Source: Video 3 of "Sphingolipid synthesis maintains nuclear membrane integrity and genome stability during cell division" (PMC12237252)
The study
The authors lower the synthesis of sphingolipids, mainly long-chain bases, by blocking the enzyme serine palmitoyltransferase (SPT) genetically or with the drug myriocin, and examine nuclear shape, cell cycle progression and chromosome segregation in yeast and in human cell lines.

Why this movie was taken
It is the untreated control for a matching movie of cells given 5 µM myriocin. RPE-1 cells (human, hTERT-immortalised retinal pigment epithelial) grow at 37°C in medium with lipid-depleted (charcoal-filtered) serum, without drug. Imaging is label-free on a Nanolive 3D microscope: grey levels come from refractive index, with no dye or fluorescent marker. The authors chose this method to see the nuclear envelope directly. Single panel; frames every 5 min, played at 1 frame per s according to the caption. The file repeats many frames, so elapsed time cannot be read from the frame number. No clock, scale bar or labels are visible in the first and last frames.

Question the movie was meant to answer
In cells without the drug, what do the nucleus and its envelope look like before, during and after division, including in the daughter cells?

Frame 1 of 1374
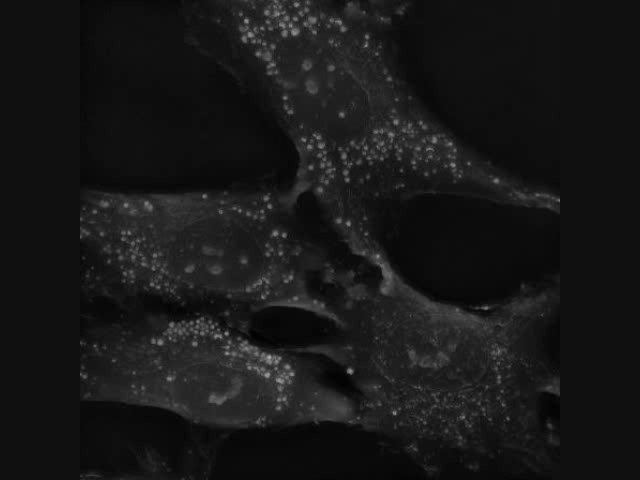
These are flat, spread RPE-1 epithelial cells, and the four whose nuclei can be seen are all in interphase: each has an intact oval nucleus with discrete nucleoli, and none has rounded up or condensed its chromosomes. Contrast comes from refractive index, so nucleoli, packed with RNA and protein, stand out from a more dilute nucleoplasm, some as several compact bodies and others as one or two large, irregular masses. The nuclear envelope, a double membrane continuous with the ER and supported by the lamina, appears as a faint, mostly smooth outline. Dense round granules crowd around the nuclei but stay out of them; they are probably lipid droplets, perhaps with some lysosomes, and their number and size differ between cells. Fine threads in the lower right cell are probably mitochondria.

In human cells generally, the envelope breaks down at mitotic entry, its membranes retreat into the ER, and they re-cover the chromosomes from late anaphase, after which the nucleus expands. That rebuilding needs membrane lipid. SPT makes the first committed step of sphingolipid synthesis, and here it is uninhibited, although serum lipids are depleted. The movie therefore sets the baseline: whether smooth nuclei like these give rise to smooth daughter nuclei.

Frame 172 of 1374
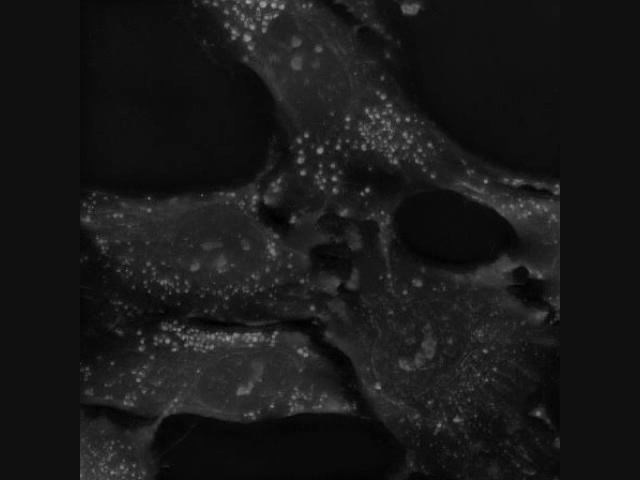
All four cells stay in interphase and spend this interval crawling and remodelling their contacts. Each nucleus keeps its recognisable set of nucleoli, and none of the cells rounds up. The lower right cell's nucleolar mass becomes a curved band, probably because the nucleus turned or the mass reshaped.

Where the cells meet, thin sheets and fingers repeatedly extend and withdraw, as expected of actin-driven lamellipodia that have not settled into stable junctions. The two left-hand cells spread early and narrow the gap between them to a slit. The large opening on the right barely changes at first, then shrinks late as the surrounding cells advance into it. Another granule-rich cell moves in at the lower left.

In the lower left cell, the granules shift from an arc over the nucleus to a row along the edge facing its neighbour. The middle left cell's granules look smaller, possibly from lipid use, though a focus change could do this. It could also explain the fainter envelopes, which show no obvious lobing.

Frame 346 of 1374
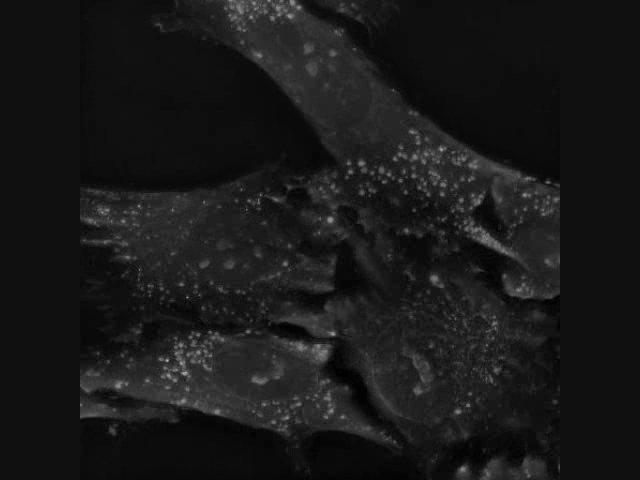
All four cells are still in interphase, so the envelope seen here is still the pre-division baseline. It reads best in the lower left cell, where a thin, smooth oval line now surrounds the nucleolar mass, supporting the idea that its earlier faintness was a matter of focus.

The main activity is migration. The upper cell and its neighbours advance over the oval opening and narrow it through the first half of the interval; by about two thirds of the way through, only small clefts between their edges remain of it, probably through lamellipodial crawling. The upper cell then narrows, while its granules gather behind the nucleus and fill a tapering process toward the right-hand cell. That cell draws back from it, opening a new cleft. The middle left and lower right cells also separate where they had touched, leaving fingered edges, so contacts remain temporary.

In the lower left cell the granules redistribute from the row along its edge to both ends of the nucleus. In the lower right cell, fine granules concentrate on one side of the nucleus, perhaps around the centrosome, where microtubule transport would gather them.

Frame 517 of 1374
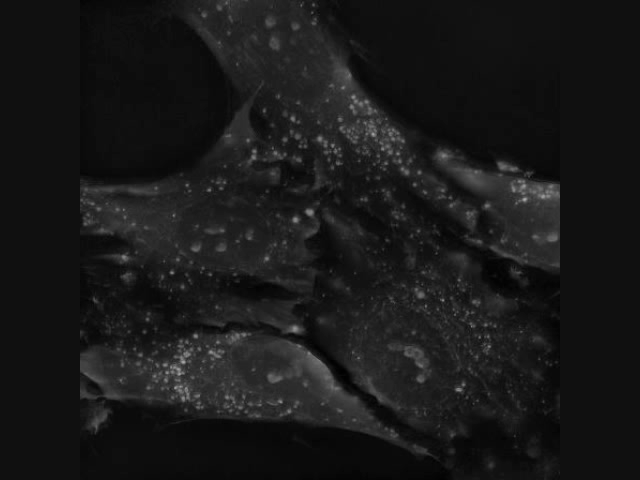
All the cells followed here remain in interphase: their nucleoli persist, and neither condensed chromosomes nor mitotic rounding appears. The lower right cell's envelope is again traceable as a faint smooth oval around a curved, beaded nucleolar mass, extending the pre-division baseline.

The cells keep migrating and exchanging contacts. The upper cell withdraws its granule-filled process from the right-hand cell early, then its nucleus shifts away from the group while granules stay behind it, as expected if the cell body moves ahead of a trailing sheet. The lower right cell pushes a thin, ruffling lamella toward that sheet, and the gaps between them open and shrink repeatedly. Late on, the middle left cell draws out a pointed process along the upper cell, probably a tensed remnant of their contact.

The lower left cell loses its lower projection and smooths its edge. Its granules leave the end nearest the lower right cell and gather behind and below the nucleus. Its cytoplasm brightens only along the margin facing that neighbour, perhaps a local thickening or contracted edge, while the cell as a whole keeps the same brightness; with an intact nucleolus as well, nothing suggests mitotic entry.

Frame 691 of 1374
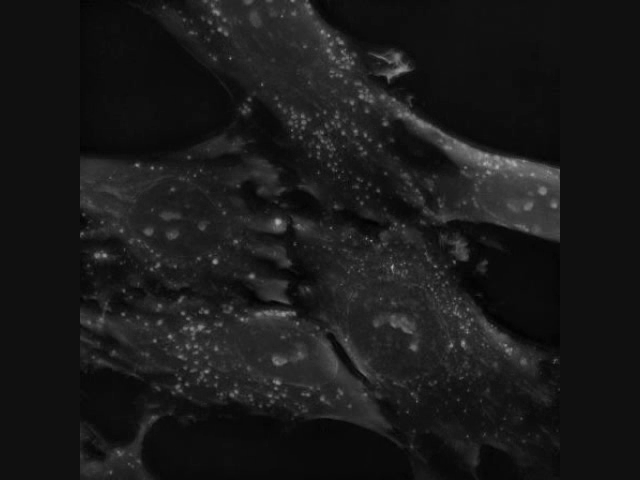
The followed cells stay in interphase, and their envelopes now give the clearest pre-division baseline so far: smooth, closed ovals surround discrete nucleoli in the middle left, lower left and right-hand cells, with a fainter outline in the lower right cell. None shows obvious lobing.

Migration reshapes their contacts. The lower right cell pulls back on its right side, and the cleft there widens into a large opening with a taut, concave edge, as expected where contractile actin bundles span an unattached margin. Its fine granules stay clustered beside the nucleus around a small bright rod, consistent with, but not proof of, a centrosomal position. The right-hand cell slides inward along the upper cell, bringing its nucleus into view. The middle left cell loses its pointed process early, then its nucleus moves away from the lower right cell while its facing edge breaks into fingers, probably adhesions resisting retraction.

The lower left cell dims by about a fifth and its bright margin fades, so it is probably flattening, the opposite of mitotic rounding.

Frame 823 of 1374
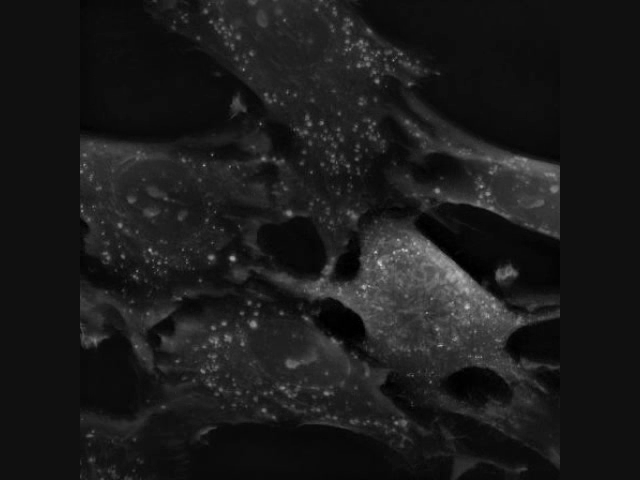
The lower right cell is entering mitosis, the first of the followed cells to do so. Its nucleolar arc first tilts upright and loses its crisp lobes, while the envelope stays a smooth, round outline. Over roughly the next 25 min the nucleolus fades into a grainy, mottled nucleoplasm that still has a clear round border, as expected in prophase, when Cdk1 shuts down rRNA transcription and the chromosomes condense inside an intact envelope.

The last 5 min step is abrupt: the border between nucleus and cytoplasm disappears, and fine wormlike threads, probably the condensing chromosomes, lie among granules across the region. Envelope breakdown has probably occurred, although the thickened cytoplasm could hide a remnant. The cell pulls in and brightens as the same contents pile into a thicker body. Holes open around it, but tapering strands still tie it to neighbours and substrate, probably retraction fibres and persistent adhesions.

The middle left and lower left cells keep their nucleoli and smooth envelopes, so this is one cell's cycle transition, not a shared stress response.

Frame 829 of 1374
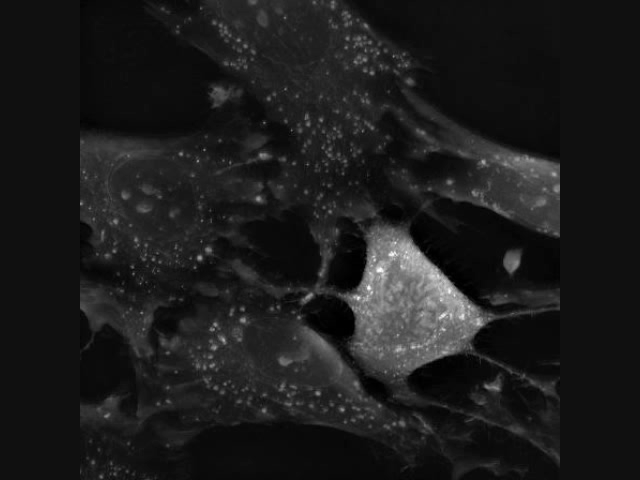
The lower right cell now has visibly condensed chromosomes: short, rod-like and wormlike bodies fill its centre where the nucleolus and a smooth envelope used to be. They are scattered rather than lined up on a plate, and no continuous outline surrounds them, so prometaphase fits best and the earlier inference of envelope breakdown is strengthened. Late prophase with a hidden envelope remains possible. Compacted chromatin has enough mass to stand out without dye.

Granules lie mostly around the chromosomes, including a row along one side. In other human cells, ER and organelles are similarly kept out of the spindle region, which may explain this ring.

In one abrupt step the cell also pulls in its margins and brightens as it thickens, probably through cortical actomyosin contraction. Fine hairs and long tethers mark retraction fibres still anchored where it had spread. The middle left and lower left cells keep their nucleoli and smooth envelopes.

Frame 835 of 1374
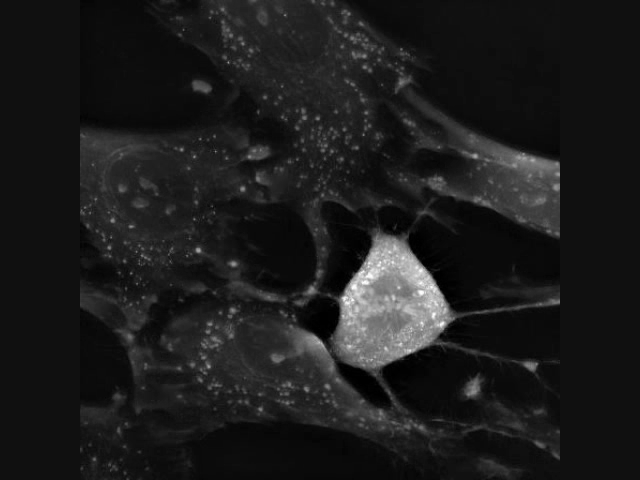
The lower right cell has built a bipolar spindle and is gathering its chromosomes at the equator. The scattered rods now form a ragged band across the cell's middle, flanked by two paler, cone-shaped zones nearly free of granules. Those zones are probably the half-spindles, where dense microtubules exclude organelles; fine streaks running from the band into the lower one may be kinetochore fibres. Some chromosomes still splay out of the band, so late prometaphase, nearing metaphase, fits best.

This ordering needs spindle microtubules to reach the chromosomes, so the envelope has opened and the late prophase alternative can be dropped. No envelope outline remains. Granules crowd the surrounding cytoplasm, where in other human cells the ER, including former envelope membrane, is also held during mitosis.

The cell rounds further, its edges becoming smoother and convex, while fine hairs and long tethers keep it anchored. The middle left and lower left cells remain in interphase with smooth envelopes.

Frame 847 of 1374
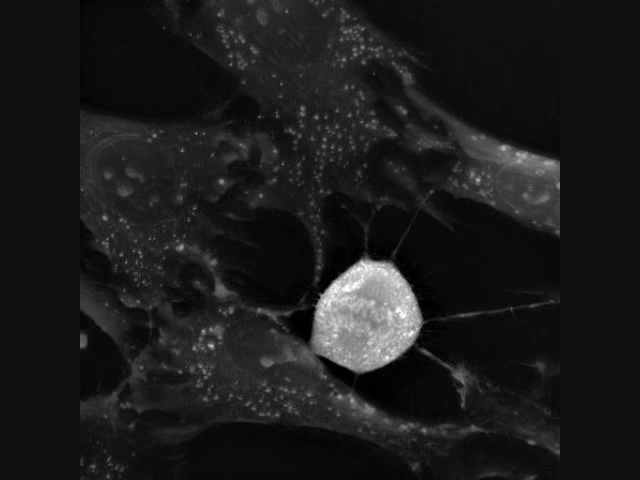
The lower right cell reaches metaphase and then begins to part its sister chromatids. Midway through the interval the splayed rods have been drawn into a single tight plate between the two granule-poor half-spindle zones. In the next image, 5 min later, that plate has become two finely striated bands with a narrow, darker seam along their whole length, each band shifted toward its own half-spindle: early anaphase. Anaphase onset requires APC/C to trigger separase, which cleaves the cohesin holding sisters together; in other cells this waits until every kinetochore is attached, and here it follows soon after the plate tightens. The spindle also turns steadily, by roughly 30 degrees over the interval.

The cell's corners draw in and its outline becomes nearly round, as expected when cortical tension and internal pressure rise while adhesions loosen, making room for the spindle. Its tethers thin but still hold; in other cells such retraction fibres orient the spindle and guide respreading (PMC7614879). No envelope outline has returned around the chromosomes.

The right-hand cell's nucleus comes back into view as a smooth oval with intact nucleoli, and the middle left nucleus also stays smooth, so these neighbours remain in interphase.

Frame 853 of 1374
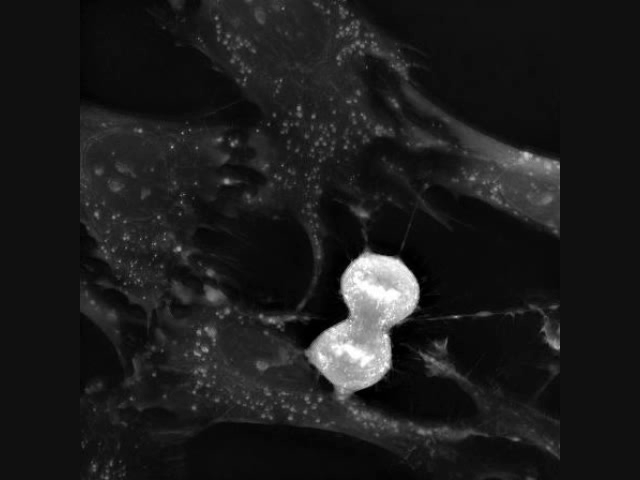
The lower right cell has moved its sister chromatids far apart and is cutting itself in two, so it is now in late anaphase or early telophase. Within one 5 min step the two parted bands become compact, dense bars nearly three times as far apart, one in each half, and a furrow pinches the cell between them. In other cells this movement combines shortening kinetochore fibres with spindle elongation. Falling Cdk1 activity allows RhoA to assemble the actomyosin ring that probably draws in this furrow.

The neck is still broad and poor in granules, as expected if central spindle microtubules fill it. No chromatin is seen trailing through it, so segregation looks clean at this resolution. The division axis follows the earlier oblique spindle.

The envelope should now begin re-forming from ER around each chromatin mass, but no outline can be resolved yet. Some tethers have detached, while others still anchor the cell. The middle left neighbour keeps its nucleoli and a smooth envelope.

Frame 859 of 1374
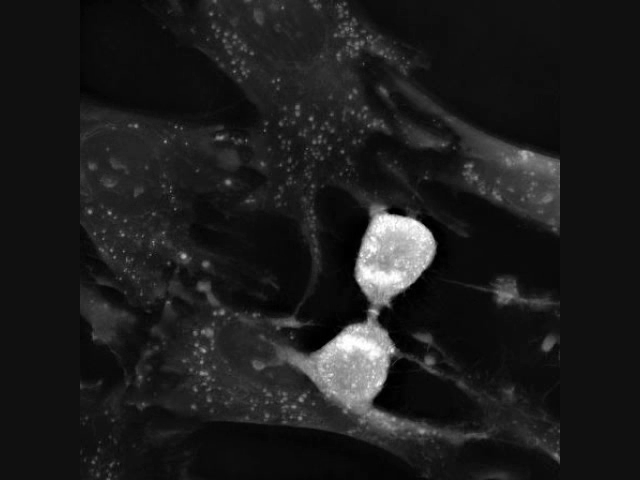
The dividing cell has nearly finished cytokinesis: within 5 min the broad neck has constricted to a thin bridge joining two daughters. The bridge carries a dense crossband, probably the early midbody, where the contractile ring has compacted the central spindle microtubules. Abscission has not occurred, and no chromatin is visible in the bridge.

Each daughter keeps a dense band, now on its bridge side, with a paler, grainy zone beyond it. The two bands are as bright as the anaphase bars were and about as far apart, so they are most likely the same chromatin, its edges now less crisp as it packs into a new nucleus; organelles gathered against it may add to the density. Telophase fits, but no envelope outline can be traced, so daughter nuclear shape cannot be judged yet.

The daughters move apart, the upper one toward the upper cell, and become angular. The lower one broadens at its attachments to the left and below, probably the start of respreading as adhesions rebuild after mitotic exit. The long right-hand tether now carries a clump, and beyond it only a fine thread runs toward the upper daughter, so whether this attachment still holds is unclear.

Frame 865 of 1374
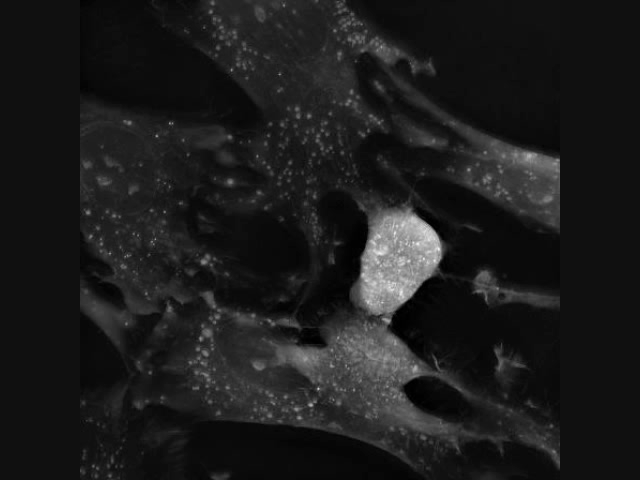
The two daughters leave mitosis out of step in shape: the lower one flattens in one abrupt step, while the upper stays thick. The lower daughter dims as its contents spread into a thinner sheet, which joins its left attachment and runs along the old tethers on the right, enclosing a small oval opening. Adhesions rebuilding after Cdk1 falls, with Rac-driven protrusion along retraction fibres, would explain this reuse of the mother's footprint, which is also seen in other cultured human cells (PMC7614879). The upper daughter lengthens toward its sister and broadens against the upper cell.

The dense bands beside the bridge disperse in both daughters, and granules and fine threads now spread through the cytoplasm, as expected when chromatin decondenses and organelles redistribute. A small dense body between the daughters is probably the midbody, so abscission cannot be called. Reforming nuclei are probably hidden beneath this material; neither envelope can be traced.

A fine thread joins the upper daughter to the clump on the right-hand tether, so this old attachment still links it to that side.

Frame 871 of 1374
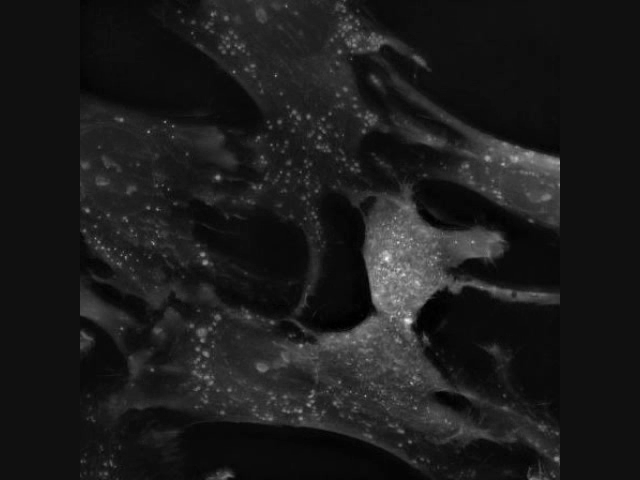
The upper daughter now catches up with its sister and respreads in one abrupt step. It flattens and dims as its thick body spreads into a thinner sheet, and it pushes a broad, granule-poor lobe with a ruffled tip into the open space on its right, probably a lamellipodium driven by Rac and Arp2/3 actin assembly. Its left margin pulls into a taut concave edge between attachments, as expected when contractile actin spans unattached substrate. Its lower right corner now meets the long tether broadly where a fine thread ran before, as if this surviving attachment guides its respreading.

The lower daughter continues spreading, narrowing its oval opening and closing the gap beside the lower left cell, which it meets or overlaps. A bright, compact body remains where the sisters meet, probably the midbody, so abscission still cannot be called.

Fine granules fill both daughters' cytoplasm and probably cover the re-forming nuclei: neither shows a traceable envelope or clear nucleoli, so their smoothness remains untested.

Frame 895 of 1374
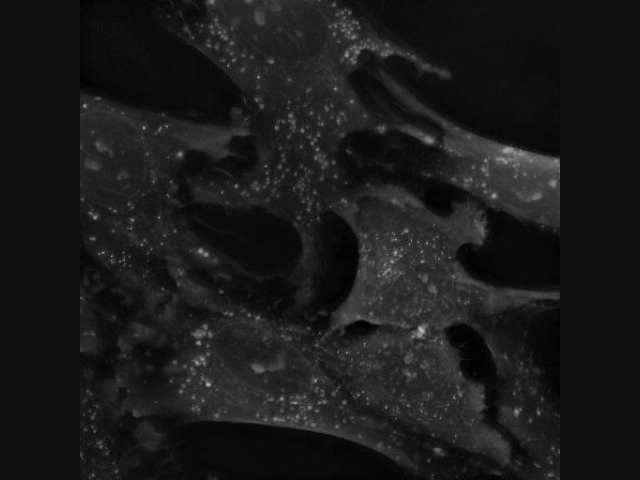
Both daughters have re-formed interphase-like nuclei, and each lies close to the midbody. As the upper daughter thins steadily, a rounded, granule-poor area emerges in each sister, holding several small, scattered dense bodies. These are probably nucleoli: in other human cells, rRNA transcription restarts at several chromosome sites after mitosis, and the small nucleoli later fuse. Parts of a faint curved envelope can now be traced, most clearly in the lower daughter, with no deep lobing so far, but neither contour is complete.

In the upper daughter, bright granules gather on the far side of the nucleus from the bridge, perhaps around the centrosome. The sisters' shared border sharpens as clefts open on both sides of it, yet the dense midbody still sits between them, so abscission remains uncertain. The upper daughter withdraws its right lobe, then ruffles there again, while its lower left corner extends toward the lower left cell. A ruffling sheet, probably another cell's, advances beside the lower daughter.

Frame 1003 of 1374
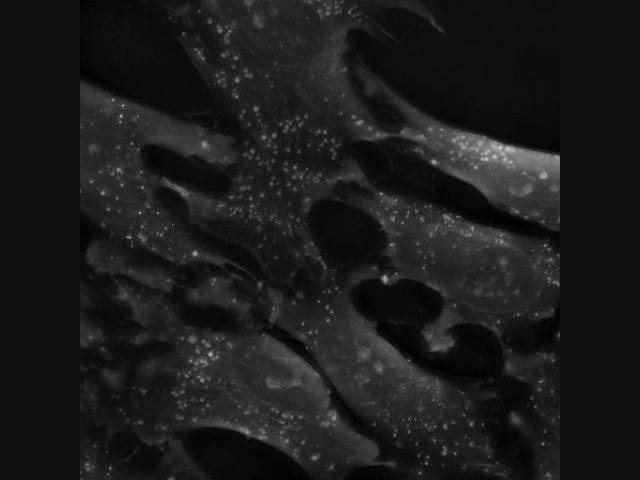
The upper daughter has now rebuilt a smooth nucleus: by the end of the interval its envelope is a nearly continuous oval around several small nucleoli, without obvious lobing. This is the first daughter envelope clear enough to compare with the smooth pre-division nuclei, and it suggests that reassembly and expansion worked normally in this cell. The lower daughter's nucleoli become rounder and more distinct, consistent with resumed ribosome production and perhaps nucleolar fusion, but its envelope is too faint to judge.

The sisters crawl apart. The upper one elongates to the right along the old tether, carrying its nucleus away from the midbody, while its clustered granules spread along the upper margin. Its left edge first reaches the upper cell, then withdraws late, opening an oval gap. Openings between the sisters also enlarge, leaving the midbody on a narrow strand at the upper daughter's trailing edge. They may still be joined, though a midbody remnant can persist after abscission.

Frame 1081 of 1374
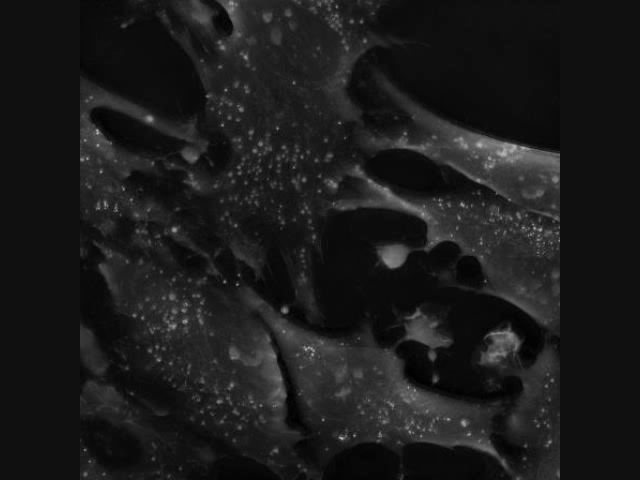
The sisters pull fully apart, and the last visible link between them breaks. As the upper daughter withdraws to the right, the openings between them merge and its trailing strand is drawn into one long thread, with the dense midbody at the far end. The thread then disappears, while the midbody remains near the lower daughter's upper left edge. That daughter may have inherited the remnant; abscission itself could have come earlier, leaving only a membrane tether.

Both daughters probe the new gap. Stalked, rounded bodies appear along their margins, then a spiky sheet and a meshed ruffle, probably a mix of recoiling retraction fibres and fresh actin protrusions, although some may be detached fragments.

The upper daughter's smooth envelope stays visible early, then fades as the cell moves, probably leaving focus. The lower daughter keeps discrete nucleoli, some now larger or clustered, but its envelope still cannot be judged. The lower left neighbour flattens and keeps its nucleolus, so it remains in interphase.

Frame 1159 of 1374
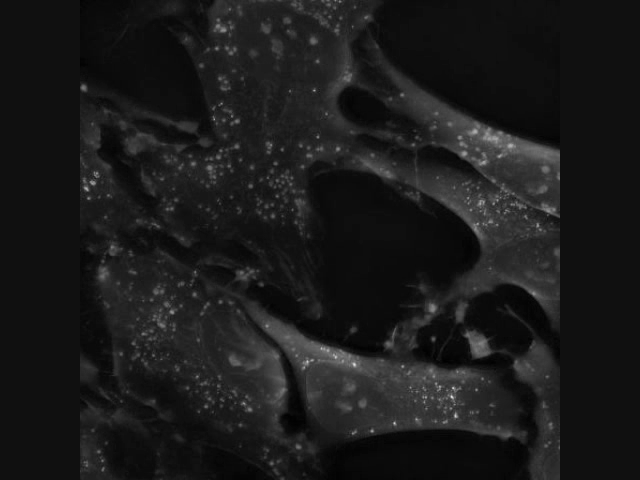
Both daughters now show smooth interphase nuclei, so the control question can be answered for the sister that was still unjudged. In the lower daughter a thin, rounded envelope emerges around several discrete nucleoli; it forms a nearly complete oval partway through and is best traced at its left end, with no lobes or buds. In the upper daughter a faint smooth oval comes back into view; part lies out of the field. With SPT uninhibited, both nuclei have been rebuilt without visible deformity despite lipid-depleted serum. These images report shape, not whether the envelopes are sealed or how much SPT contributed.

The lower daughter's granules, scattered at first, gather beside the nucleus, perhaps around its centrosome as interphase microtubules transport them.

The sisters keep probing the gap. Stalked bodies and ruffles appear, reshape and vanish from both margins; later the upper daughter extends a lobe and a spiky meshwork bridges the cells, probably new adhesive contact rather than the old division link. Elsewhere their margins smooth into taut arcs, consistent with contractile actin. The midbody remnant can no longer be identified with confidence.

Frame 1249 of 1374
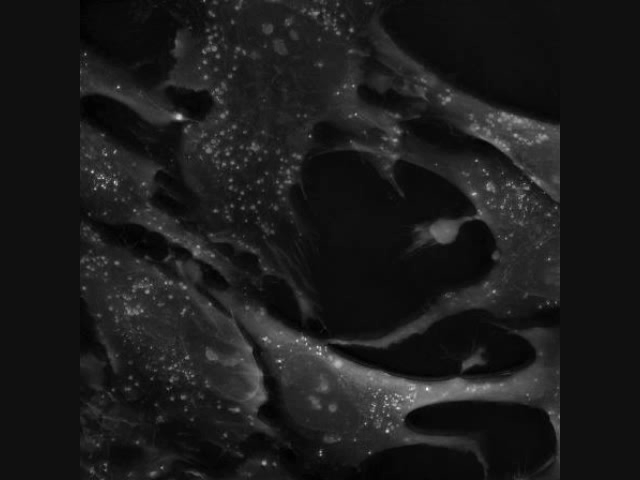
Both daughters remain in interphase and put most of their activity into migration and contact. The lower daughter's discrete nucleoli persist inside a faint, rounded nucleus with no visible lobes, so its smooth shape holds well after division. The upper daughter's envelope can't be traced as its nucleus shifts outward, so it adds no new evidence.

The spiky meshwork between the sisters consolidates into one smooth arm from the upper daughter, which thins and slides its tip along the lower sister's margin, probably as adhesions at its end are replaced. The lower daughter shifts toward the lower left cell while drawing out its opposite end into a tapering band. Its granule cluster stays beside the nucleus, as expected if microtubules hold it near the centrosome.

Stalked bodies still form and collapse. One near the upper daughter first looks isolated, then shows a stalk and a fringed tip, favouring live actin protrusions over fragments. Similar bodies appear beside the upper cell, so they aren't peculiar to the daughters.

